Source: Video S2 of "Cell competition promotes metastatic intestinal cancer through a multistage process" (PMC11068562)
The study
The authors build 3D mixed organoids from mouse cells to model liver metastasis, and test how intestinal cancer cells and healthy liver epithelial cells affect each other. Cancer cells come from small intestinal organoids mutant for Apc, Kras (G12D) and Trp53 (R172H). Wild-type cells come from liver cholangiocyte (progenitor) organoids of mTmG mice. Small clumps of both are aggregated, starting from a 1:1 mix, and cultured in basement membrane extract with liver expansion medium.

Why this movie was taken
To follow cancer cells live in the two conditions. Left panel, "Cancer pure": cancer organoids only. Right panel, "Mixed": cancer plus wild-type liver cells. Green is Dendra2 (cancer cells), magenta is membrane tdTomato (wild-type liver cells), cyan is H2B-Cerulean3 (nuclei). Frames are taken to be maximum projections of spinning-disc confocal stacks (5 µm steps, 300 µm depth), one every 5 h, with the clock running from 0 to 70 h. No scale bar is visible in the frames seen.

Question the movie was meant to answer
Does the presence of wild-type liver cells change the behaviour of the cancer cells over time, compared with cancer cells alone?

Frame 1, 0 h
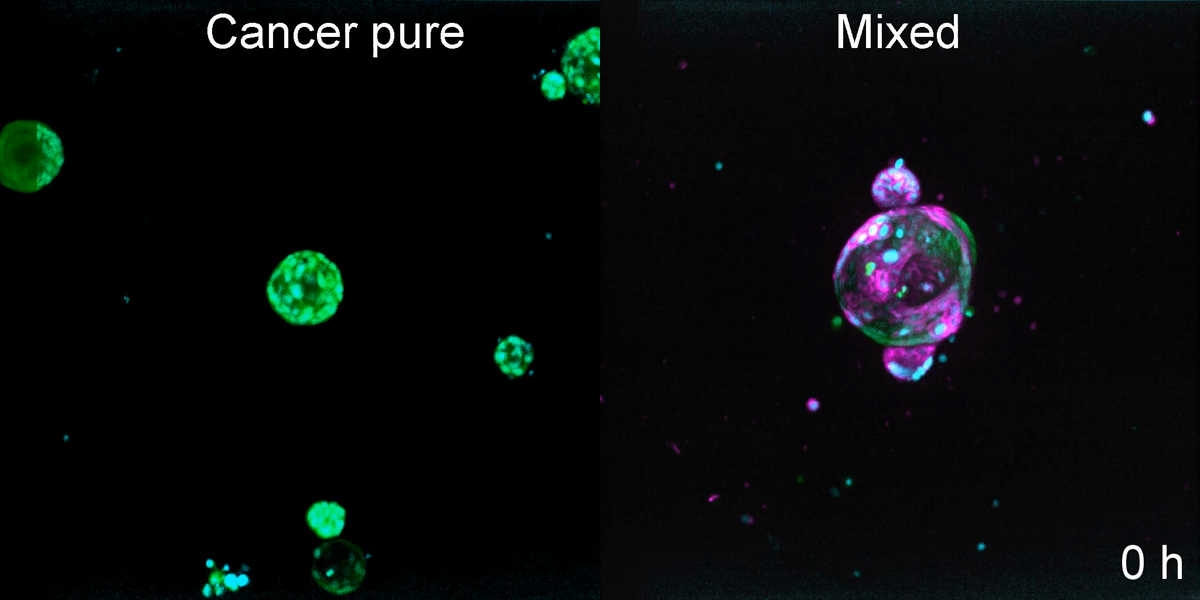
Both partners are epithelia that can close into hollow, polarised organoids, and the experiment asks whether sharing one epithelium changes how the cancer cells behave. In the cancer cells, Apc loss keeps Wnt signalling on, Kras G12D drives growth signalling and mutant p53 weakens damage and stress checkpoints, so they should expand without a partner. The wild-type cholangiocyte progenitors also proliferate in liver expansion medium and typically form thin-walled cysts inflated by secreted fluid. Contact could leave the cancer cells unaffected, restrain them, or make them spread, grow or compete for space.

At the start, the pure cancer cells have already formed compact, rounded organoids with closely spaced H2B-Cerulean3 nuclei; a few are larger or dimmer and look cystic. The mixed structure is a much larger cyst in which tdTomato liver cells occupy broad patches of the wall and Dendra2 cancer cells form thinner stretches, notably along one flank. Its wide, sparsely spaced nuclei suggest a stretched epithelium around a lumen. Two small tdTomato-rich bodies abut it, perhaps about to fuse. Scattered fragments are probably cells lost during aggregation. The conditions start at different sizes, so growth must be judged against each organoid's own starting point.

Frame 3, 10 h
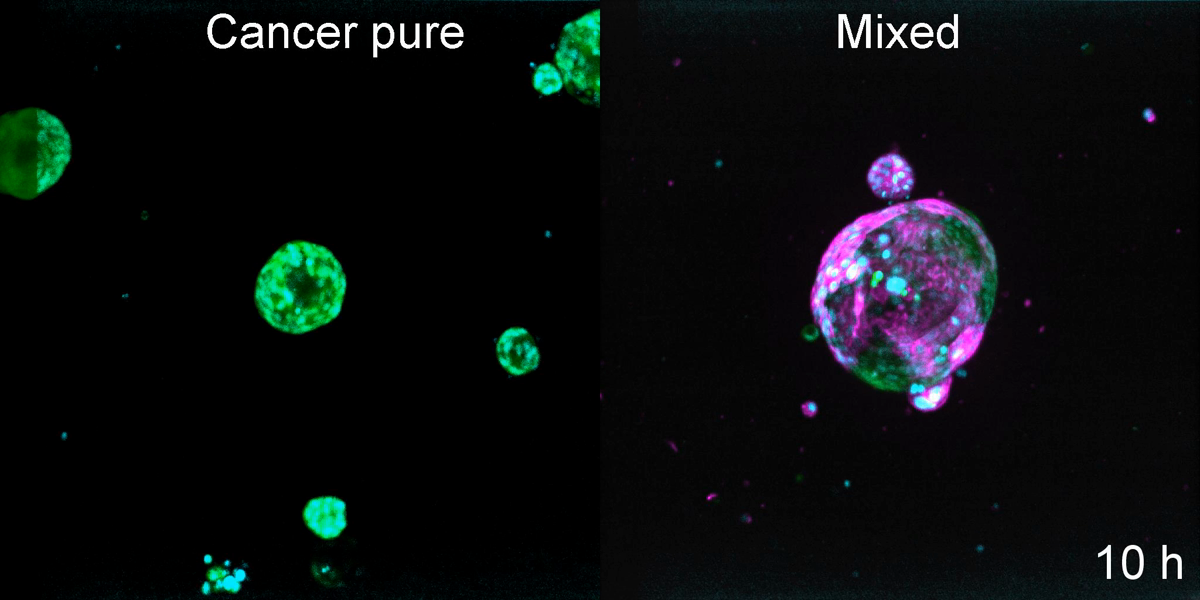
Fluid pumping is probably the main driver of growth here. The mixed cyst widens by about a third in 10 h, which for a sphere means more than doubling its volume, and that is faster than division alone would readily explain. The epithelium likely moves ions and water into a sealed lumen, stretching liver and cancer cells together. The central pure cancer organoid widens by roughly a fifth and now shows a darker centre, consistent with an opening lumen. A dim cystic neighbour collapses within the first 5 h, probably through rupture or leakage.

In the mixed wall, tdTomato liver cells still form broad bands, while Dendra2 cancer cells hold thin stretches on one flank and at the lower pole. Neither population is clearly winning yet. Compact Dendra2- and H2B-Cerulean3-bright bodies cluster over the cyst's middle; they may be cells shed into the lumen, though a projection cannot prove it. Of the two satellites, the upper one has separated and the lower has shrunk but still abuts, so fusion is not evident.

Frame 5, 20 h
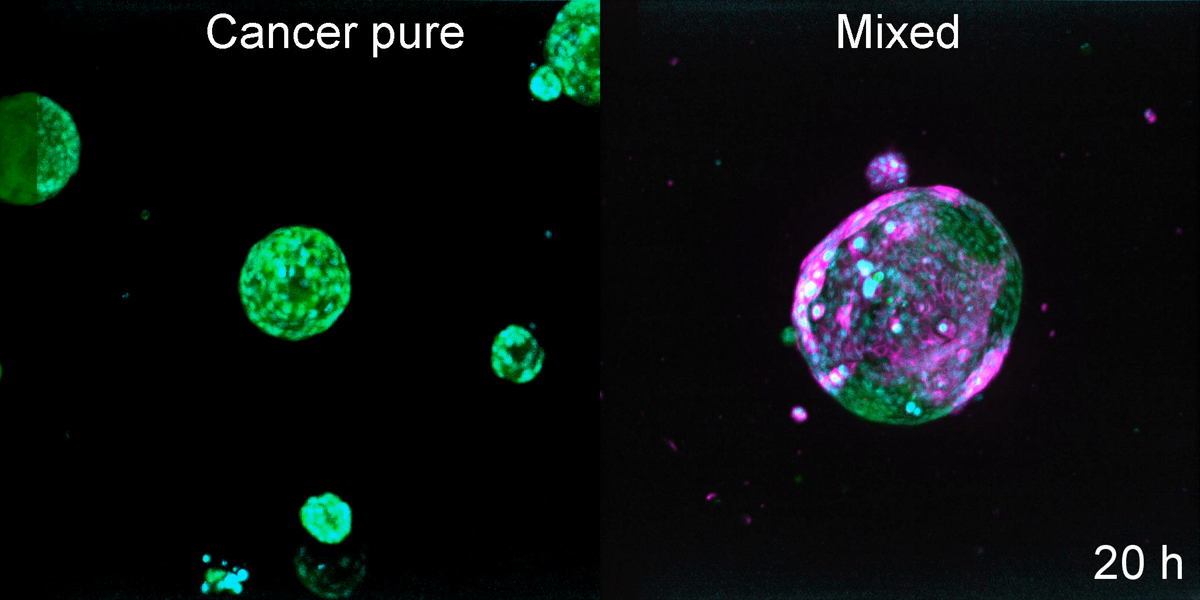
Both epithelia keep inflating, and the mixed cyst has lost its early lead. It and the central pure cancer organoid each widen by roughly a quarter, which nearly doubles the volume if they are spherical. Proportional expansion therefore shows no clear partner effect here. In the pure culture, the organoid that collapsed earlier reappears as a dim, widening ring; its cells probably resealed the wall and resumed pumping fluid.

Within the mixed wall, Dendra2 cancer cells begin to gain share. Their patches become clearer and more cohesive: the lower-pole patch nearly doubles in projected area and the upper one roughly triples, against about 1.6-fold for the whole cyst. Stretching should spread both populations alike, so cancer cells probably divide faster or spread; a slight turn of the upper patch toward the viewer may add to its gain. The tdTomato territory also enlarges, so liver cells are not yet losing ground outright. Several tdTomato-outlined cells are now rounded around bright H2B-Cerulean3 nuclei; mitotic rounding and extrusion both fit.

The lower satellite flattens into the outline by 15 h and leaves only a trace at 20 h, so it probably merged, although overlap in projection could hide it.

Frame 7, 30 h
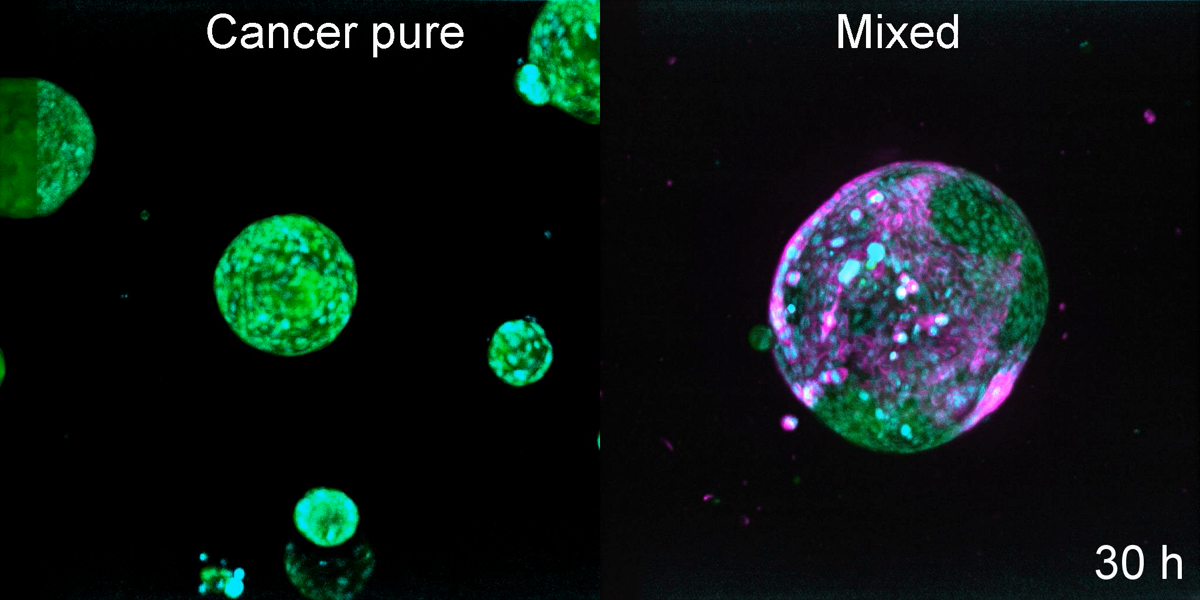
Both epithelia keep inflating at similar relative rates, so total size still shows no partner effect: the mixed cyst widens by a bit over a fifth, the central pure cancer organoid by slightly more, and the resealed ring by about a fifth.

Within the mixed wall, Dendra2 cancer cells continue to gain share. The tip of the tdTomato wedge that kept the upper and flank patches apart draws back from the edge, so these patches meet by 25–30 h. Together they rise from about 9% to 13% of the projected cyst, while the lower-pole patch gains only slightly on it. The borders are sharp, as between two cohesive epithelia, and cancer cells may be dividing faster or gaining space locally, though a patch turning toward the viewer would look similar. The liver territory still enlarges, but more slowly than the cyst. The thick tdTomato rim on the opposite flank thins, as a stretched epithelium should.

More compact, tdTomato-rich bodies with bright nuclei lie over the cyst's middle, which could be extruded liver cells. Bright H2B-Cerulean3 clumps persist over hours, far longer than mitosis, favouring shed or dying cells. The upper satellite fades evenly, probably leaving the imaged depth; fusion is not shown.

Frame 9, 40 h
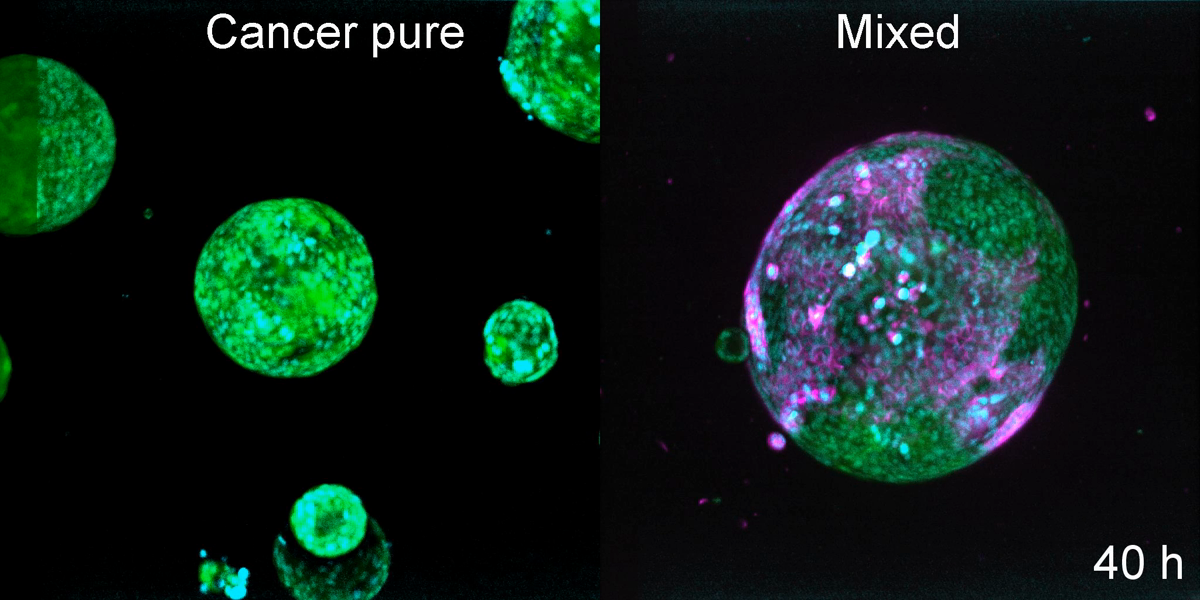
The Dendra2 cancer patches keep gaining share of the wall while liver expansion stalls. The mixed cyst widens by about a fifth, but the joined upper and flank territory widens by closer to a third, reaching about 17% of the projected cyst. The bridge between its two parts broadens as the tdTomato wedge draws further back from the edge. The lower-pole patch gains slightly too. The total tdTomato-dominated area barely increases while the cyst's area grows by more than 40%. Bright tdTomato plaques on the rim hold their positions, so rotation toward the viewer looks unlikely.

The liver meshwork also begins to thin around the cyst's middle, where rounded tdTomato-positive bodies cluster. Local extrusion could do this, but the soft edge on one side also fits the cap of one wall leaving the imaged depth. Elsewhere, faster cancer division, liver-cell loss or slower liver division could each explain the changing share.

Pure cancer organoids widen by about 17–30%, a range that includes the mixed cyst, so overall inflation still shows no clear partner effect. A small Dendra2 cyst beside the mixed one also enlarges, suggesting cancer cells there can inflate without liver neighbours in their wall.

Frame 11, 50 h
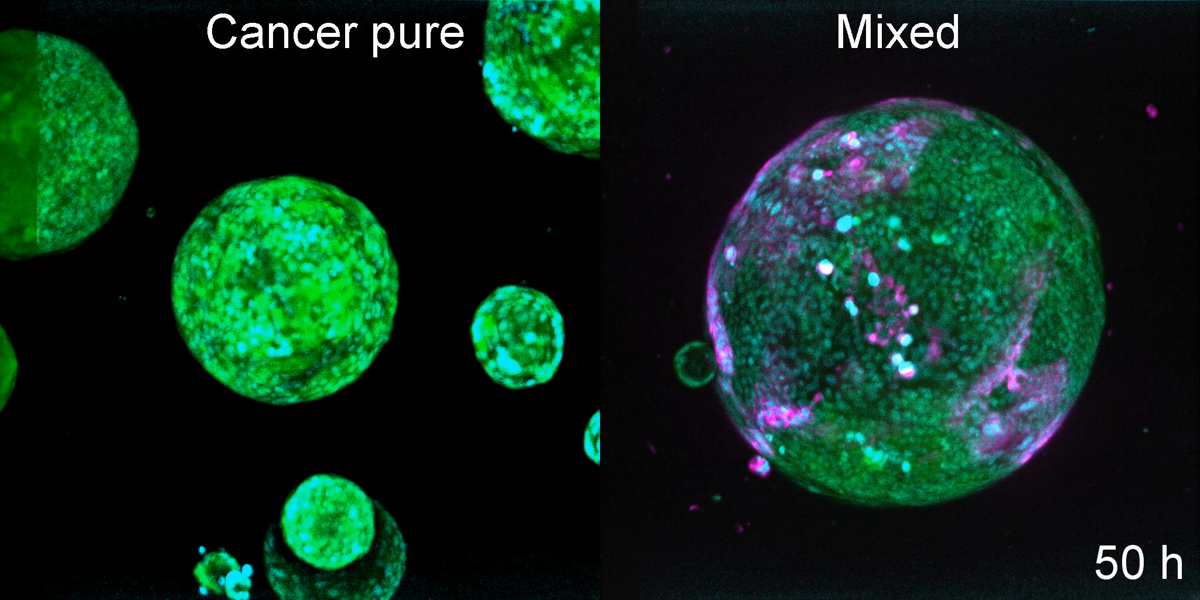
The tdTomato liver meshwork across the middle of the mixed cyst disappears between 40 and 50 h, but this probably overstates liver-cell loss. It clears from the middle outward with a soft, blurred edge, and by 50 h the remnants on opposite flanks end at about the same distance from the centre, just over half the cyst's radius. A growing sphere whose cap passes out of the 300 µm imaged depth would lose signal in this pattern. Weak Dendra2 was already detectable over the middle, so the closely spaced cancer cells now exposed there may belong to the opposite wall.

Before the clearing reaches it, the sharply bordered upper cancer patch still expands, so a real gain in cancer share continues alongside. The tdTomato wedge beside the flank patch is reduced to a strip caught between that patch and the clearing. Rounded tdTomato bodies stay clustered over the middle, consistent with extrusion into the lumen. In mixed intestinal organoids, cancer cells eliminate wild-type neighbours by forced death and luminal extrusion [PMC8278394], but this movie cannot show who triggers any loss.

The cyst widens by just under a fifth and measurable pure cancer organoids by roughly a quarter, so the mixed cyst shows no overall growth advantage.

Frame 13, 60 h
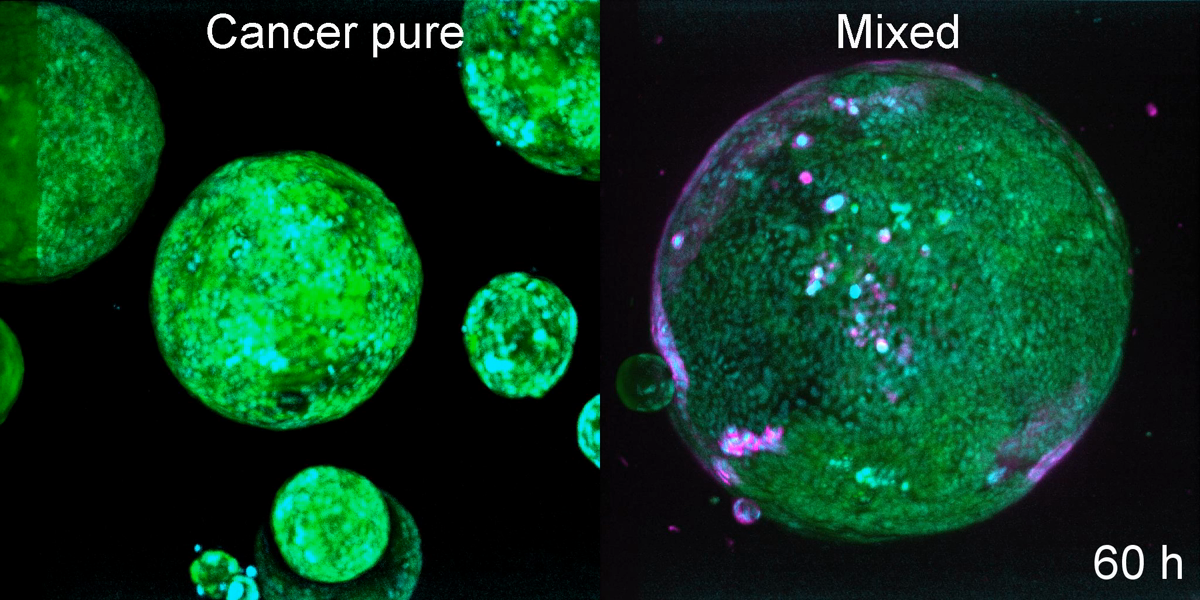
Liver cells visible in the mixed wall shrink to edge remnants, but the way they vanish makes true elimination uncertain. The tdTomato strip on the cancer-rich flank disappears by 55 h, while the upper patch and the lower plaque on that flank both retreat toward the rim. Their inner edges stay at similar distances from the centre, moving together from about half the cyst's radius at 50 h to roughly three-quarters or more at 60 h. Cell competition has no obvious reason to erase opposite flanks along one circle; a wall rising out of the imaged depth does. Real liver loss may be hidden within this retreat. The compact plaque near the lower pole does not retreat, which would fit a position in the half still imaged.

Where the wall is visible, it is mostly Dendra2 epithelium with closely spaced nuclei as the cyst widens by about a fifth, suggesting that cancer division keeps pace with stretching. One region beside the liver-lined rim has weak Dendra2, so its identity is less certain. Rounded tdTomato bodies persist over the middle, consistent with slowly cleared extruded cells.

Pure cancer organoids widen by a similar 20–25%. The neighbouring Dendra2 cyst widens by about a third and appears to press into the mixed wall.

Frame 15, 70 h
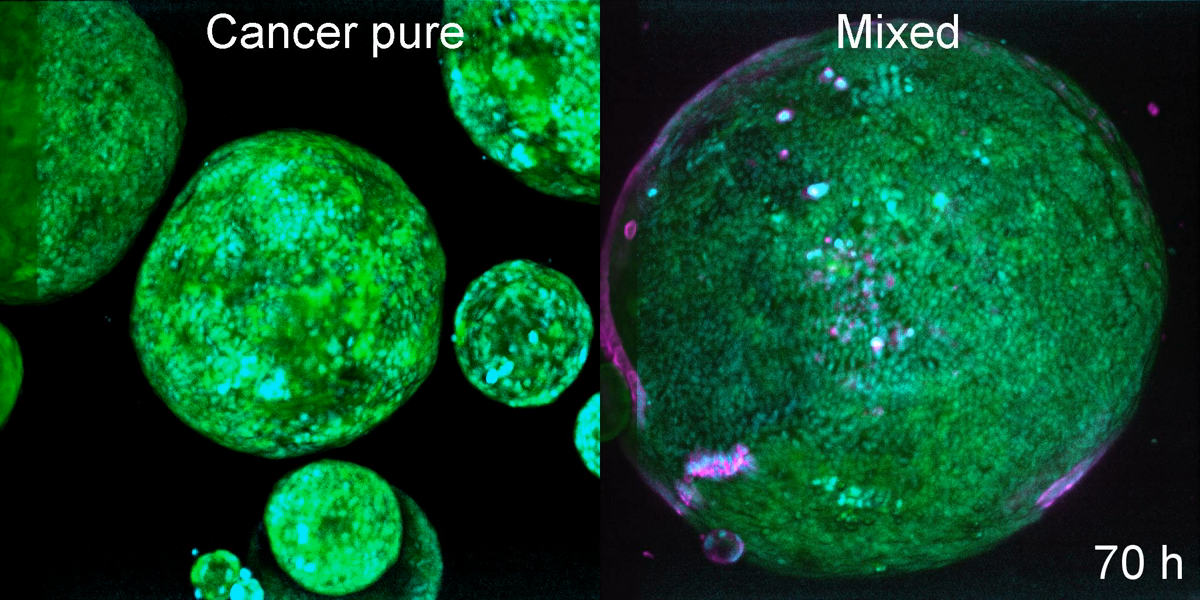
The mixed cyst keeps expanding as a mainly Dendra2 epithelium, with liver cells still visible only near its edge and in one compact plaque. The broad tdTomato patch on the upper flank thins to an edge band, and the lower patch on the opposite side contracts to a rim strip, mostly by 65 h. Both now end at about 85–90% of the cyst's radius, so this loss again fits a wall passing out of the imaged depth and cannot be read as elimination alone. The compact plaque keeps nearly the same size while the cyst widens; its liver cells neither expand with the stretching wall nor disappear, consistent with cells that have stopped spreading or are held compressed. Part of the liver-lined flank is now cropped, leaving its fate uncertain.

A small tdTomato-outlined vesicle just outside the wall widens by roughly half. Some liver cells can therefore still inflate, arguing against general medium toxicity. Rounded tdTomato bodies still cluster over the middle, consistent with extruded cells.

Inflation slows slightly in the mixed cyst, which widens by about 15%, against 15–20% for pure cancer organoids. Liver neighbours thus give no clear gain in overall expansion. Cancer cells hold most of the wall that can be seen, but how much liver epithelium has truly been lost remains unproven here.

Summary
Both epithelia behave as inflating cysts. Fluid pumped into a closed lumen probably stretches the wall while division supplies cells. From 0 to 70 h the mixed cyst and the central pure cancer organoid each widen about fourfold.

Composition changes in the mixed wall. From 10 to 40 h, sharply bordered Dendra2 cancer patches outgrow the cyst: the upper and flank patches meet by 25–30 h and rise from about 4% to 17% of its projected area. tdTomato liver territory keeps growing at first, then nearly stalls between 30 and 40 h.

From about 40 h the liver meshwork clears from the middle outward. Remnants on opposite flanks end at similar distances from the centre, about half the radius at 50 h and 85–90% at 70 h. This fits a wall cap leaving the 300 µm imaged depth, so the apparent near-total liver loss is probably exaggerated. Rounded tdTomato bodies over the middle are consistent with liver-cell extrusion, but neither individual deaths nor divisions are resolved.

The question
The movie answers it partly. Liver neighbours do not visibly stop cancer expansion: whole-organoid widening is about fourfold with or without them (0 and 70 h). Between 10 and 40 h, before the depth problem dominates, the lower cancer patch grows over fivefold in projected area and the pure cancer organoid nearly fourfold. That suggests, but does not prove, a benefit from contact; in mixed intestinal organoids, competition does raise cancer-cell proliferation [PMC8278394].

Area is not cell number, patches near the edge are foreshortened, the mixed cyst started larger, and only one is shown. Companion recordings help: pure liver organoids widen nearly threefold in 70 h, so liver cells can grow in culture. In a second mixed cyst liver territory enlarges only about threefold in area, against over eightfold for its pure control, and a broad territory survives at 70 h. Liver cells thus lose share; their complete elimination is not established.

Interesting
1. One compact liver plaque near the lower pole stays almost the same size from 60 to 70 h while the cyst widens. It may lie in the half still imaged, so its survival need not mean resistance. Its failure to expand could reflect arrest or compression: in a companion cell-cycle recording, liver nuclei with the S–G2–M reporter fall to almost none in the mixed organoid by 78 h but remain common in the pure one. Full-depth imaging, YAP staining and laser release of tension could test it.

2. A small tdTomato-outlined vesicle outside the wall hollows and more than doubles in width between 50 and 70 h, while the plaque within the wall does not grow. Restraint may require sharing an epithelium; in intestinal cultures, factors secreted by cancer cells are not sufficient to eliminate wild-type cells [PMC8278394]. Confidence is moderate, with one example. Separated co-culture or conditioned medium would test it.

3. Rounded tdTomato bodies stay clustered over the middle even as the cyst widens, and remain at 70 h after the liver meshwork there has gone from view. Liver cells may be extruded apically and settle on the lumen floor. Their position is clear, but their depth and viability are not. Side views, a live caspase reporter and caspase inhibition would separate extrusion of living cells from death.

